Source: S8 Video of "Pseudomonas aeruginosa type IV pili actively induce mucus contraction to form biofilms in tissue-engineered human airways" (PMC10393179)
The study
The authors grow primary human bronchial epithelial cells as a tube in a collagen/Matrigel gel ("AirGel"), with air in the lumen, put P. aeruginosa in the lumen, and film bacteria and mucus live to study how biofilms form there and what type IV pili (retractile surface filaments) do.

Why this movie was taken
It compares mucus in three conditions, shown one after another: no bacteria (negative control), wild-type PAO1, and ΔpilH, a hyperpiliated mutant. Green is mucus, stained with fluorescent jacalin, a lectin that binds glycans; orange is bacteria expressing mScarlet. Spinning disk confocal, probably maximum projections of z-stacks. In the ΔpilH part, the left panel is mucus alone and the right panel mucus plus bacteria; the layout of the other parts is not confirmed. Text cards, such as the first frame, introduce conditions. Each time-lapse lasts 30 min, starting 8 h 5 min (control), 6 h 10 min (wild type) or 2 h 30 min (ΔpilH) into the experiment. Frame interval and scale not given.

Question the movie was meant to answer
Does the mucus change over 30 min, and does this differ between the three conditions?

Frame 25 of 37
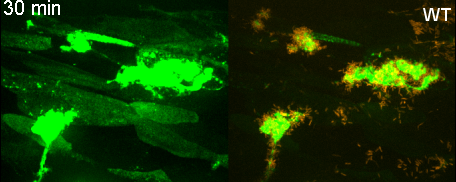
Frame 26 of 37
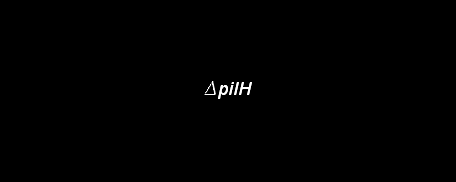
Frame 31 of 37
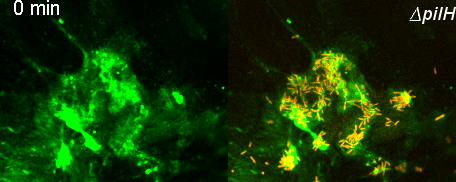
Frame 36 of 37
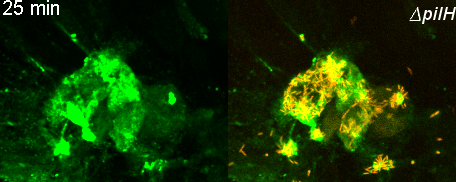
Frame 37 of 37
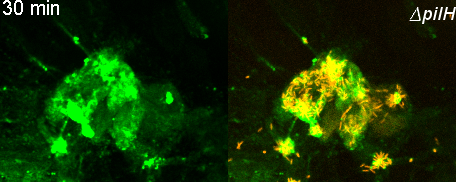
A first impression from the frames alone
Rods on one contracting lobe become dim and blurred while rods elsewhere stay sharp. Seen: at 0-10 min the rods on this lobe are crisp and bright. From about 15 min many look fainter and hazier, the lobe's jacalin surface looks smoother and more dome-like, and rods on the other lobe and the detached aggregate stay sharp. The blur is local, so a whole-field focus change does not explain it. Inference: in-plane contraction may come with thickening, folding or rolling, carrying part of the colony beneath gel or out of the imaged depth. Some of the measured compaction would then be folding in 3D rather than squeezing water from the gel, and buried bacteria would gain a shielded niche. Rods could instead have left, with deeper ones now visible, or the mScarlet signal could be bleaching or weakening locally.

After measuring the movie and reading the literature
Fading bacteria on mucus: likely a focus shift
In one film, bacteria on one lobe of a shrinking mucus clump turn dim and hazy, but a longer film of the same spot shows they were just as hazy earlier, sharpened, and faded again in step with focus changes elsewhere in the view, so the fading is most likely a shift in imaging depth and is not evidence of burial.

The decisive test, a side view of the original z-stacks, cannot be run here. What follows is therefore a strong inference about one lobe in one recording, not proof.

The first reader saw rods on one lobe of a contracting ΔpilH mucus clump become dim and hazy and suggested folding or burial. The dimming is in the pixels: between 10 and 15 minutes the bright end of the lobe's bacterial signal falls from saturation to about 206 and fine contrast drops by about a quarter, while the left and top lobes brighten. Bright area does not fall, so the rods did not simply leave.

S9 Video holds the same recording, beginning 55 minutes earlier and with a wider view. There the lobe is hazy at 95-125 minutes, crisp at 130-160 and hazy again. The movie of interest starts in the crisp phase, which makes a return look like a one-way event. Over the same period 13 of 43 textured red tiles and 11 of 41 green tiles lose sharpness and regain it, nearly all in the upper half of the view. Lobe brightness mirrors that sharpness (Spearman -0.93 over 18 frames), and a bacteria-free cell beside it follows it (+0.92). At matched focus the lobe is about equally bright before and after. A depth shift across a curved, uneven tissue explains these together; progressive burial does not predict the reversal.

Several measurements are less tidy. Only one of three lobes is in antiphase. Most tiles show no dip. Frame-to-frame changes correlate at only -0.50. About 8% of rod-bearing windows (20 of 253, overlapping) are also strongly negative, so a negative correlation alone is not distinctive. Matched-focus predictions miss by 10-26 grey levels at 150-165 minutes, and late rod contrast is slightly lower than early. These leave room for a small real change in the lobe. Whether stage, gel or tissue moved is untested.

Shrinkage of the clump is not only a focus effect: at two of four thresholds its footprint falls by about a quarter with only small bumps. At the two stricter thresholds area does dip with focus, so projected area is partly focus-sensitive.

Figures 4 to 7 show contraction and rods around mucus, and none shows this lobe or folding. The authors name focus or z drift as an error source elsewhere. Growth-driven buckling of biofilms on soft gels is known but is not what is seen here. I keep the observation as confirmed and the burial reading as not supported, with a focus shift about 85% likely.

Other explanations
1) Folding, rolling or burial (first reader), about 8% as main cause: predicts one-way dimming with contraction. The lobe was hazy at 95-125 min, before much of the contraction, then cleared. Small late excesses leave room for a minor part. Untested in xz.
2) Local rise or swelling of underlying epithelium, about 5%: round cells and the smooth dome are visible from 95 min, fade at 140-150 and return. Local tissue motion in depth would look similar, but distant tiles change too.
3) Bleaching or local loss of mScarlet, under 1%: the lobe recovers once and other rods brighten.
4) Rods left, about 1%: bright area does not fall.
5) Display clipping: the main movie clips at 255, but lobe p95 and p99 in S9 stay below 255 and show the same course. Not the cause.

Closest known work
Nearest: PMC10393179 (source, opened). Same recordings; reports pilus-driven contraction, rods around mucus, and focus/z drift as an error source. Left as new: only that this lobe's dimming in S8/S9 follows focus elsewhere, a caution on reading one movie.
PMC10022679 Fast4DReg (passages opened): axial drift in 3D time-lapse and its correction; different samples.
PMC7556879 (passages opened): growing V. cholerae and P. aeruginosa biofilms buckle and dome soft gels, and V. cholerae biofilms engulf epithelial cells; growth-driven over hours and seen in reslices, not pilus-driven folding of mucus.
PMC5943362 (search abstract only): focus control in time-lapse.

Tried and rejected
A single whole-field focus measure hides the shift, since most tiles stay sharp; the tile map was needed. Whether contraction is itself produced by the focus change: connected jacalin footprint falls from 16935 to 12602 px (threshold 30) and 14283 to 10395 px (threshold 40) over 95-180 min with small bumps, so shrinkage is not only drift; but at thresholds 50 and 60 the area dips and rebounds with focus (50: 10972, 9379, 8822, 9455, 10315; 60: 8624, 6583, 6337, 7572), so 2 of 4 thresholds are focus-sensitive. The no-bacteria control of the main movie shows only a slow sharpness decline (19.97 to 19.53).

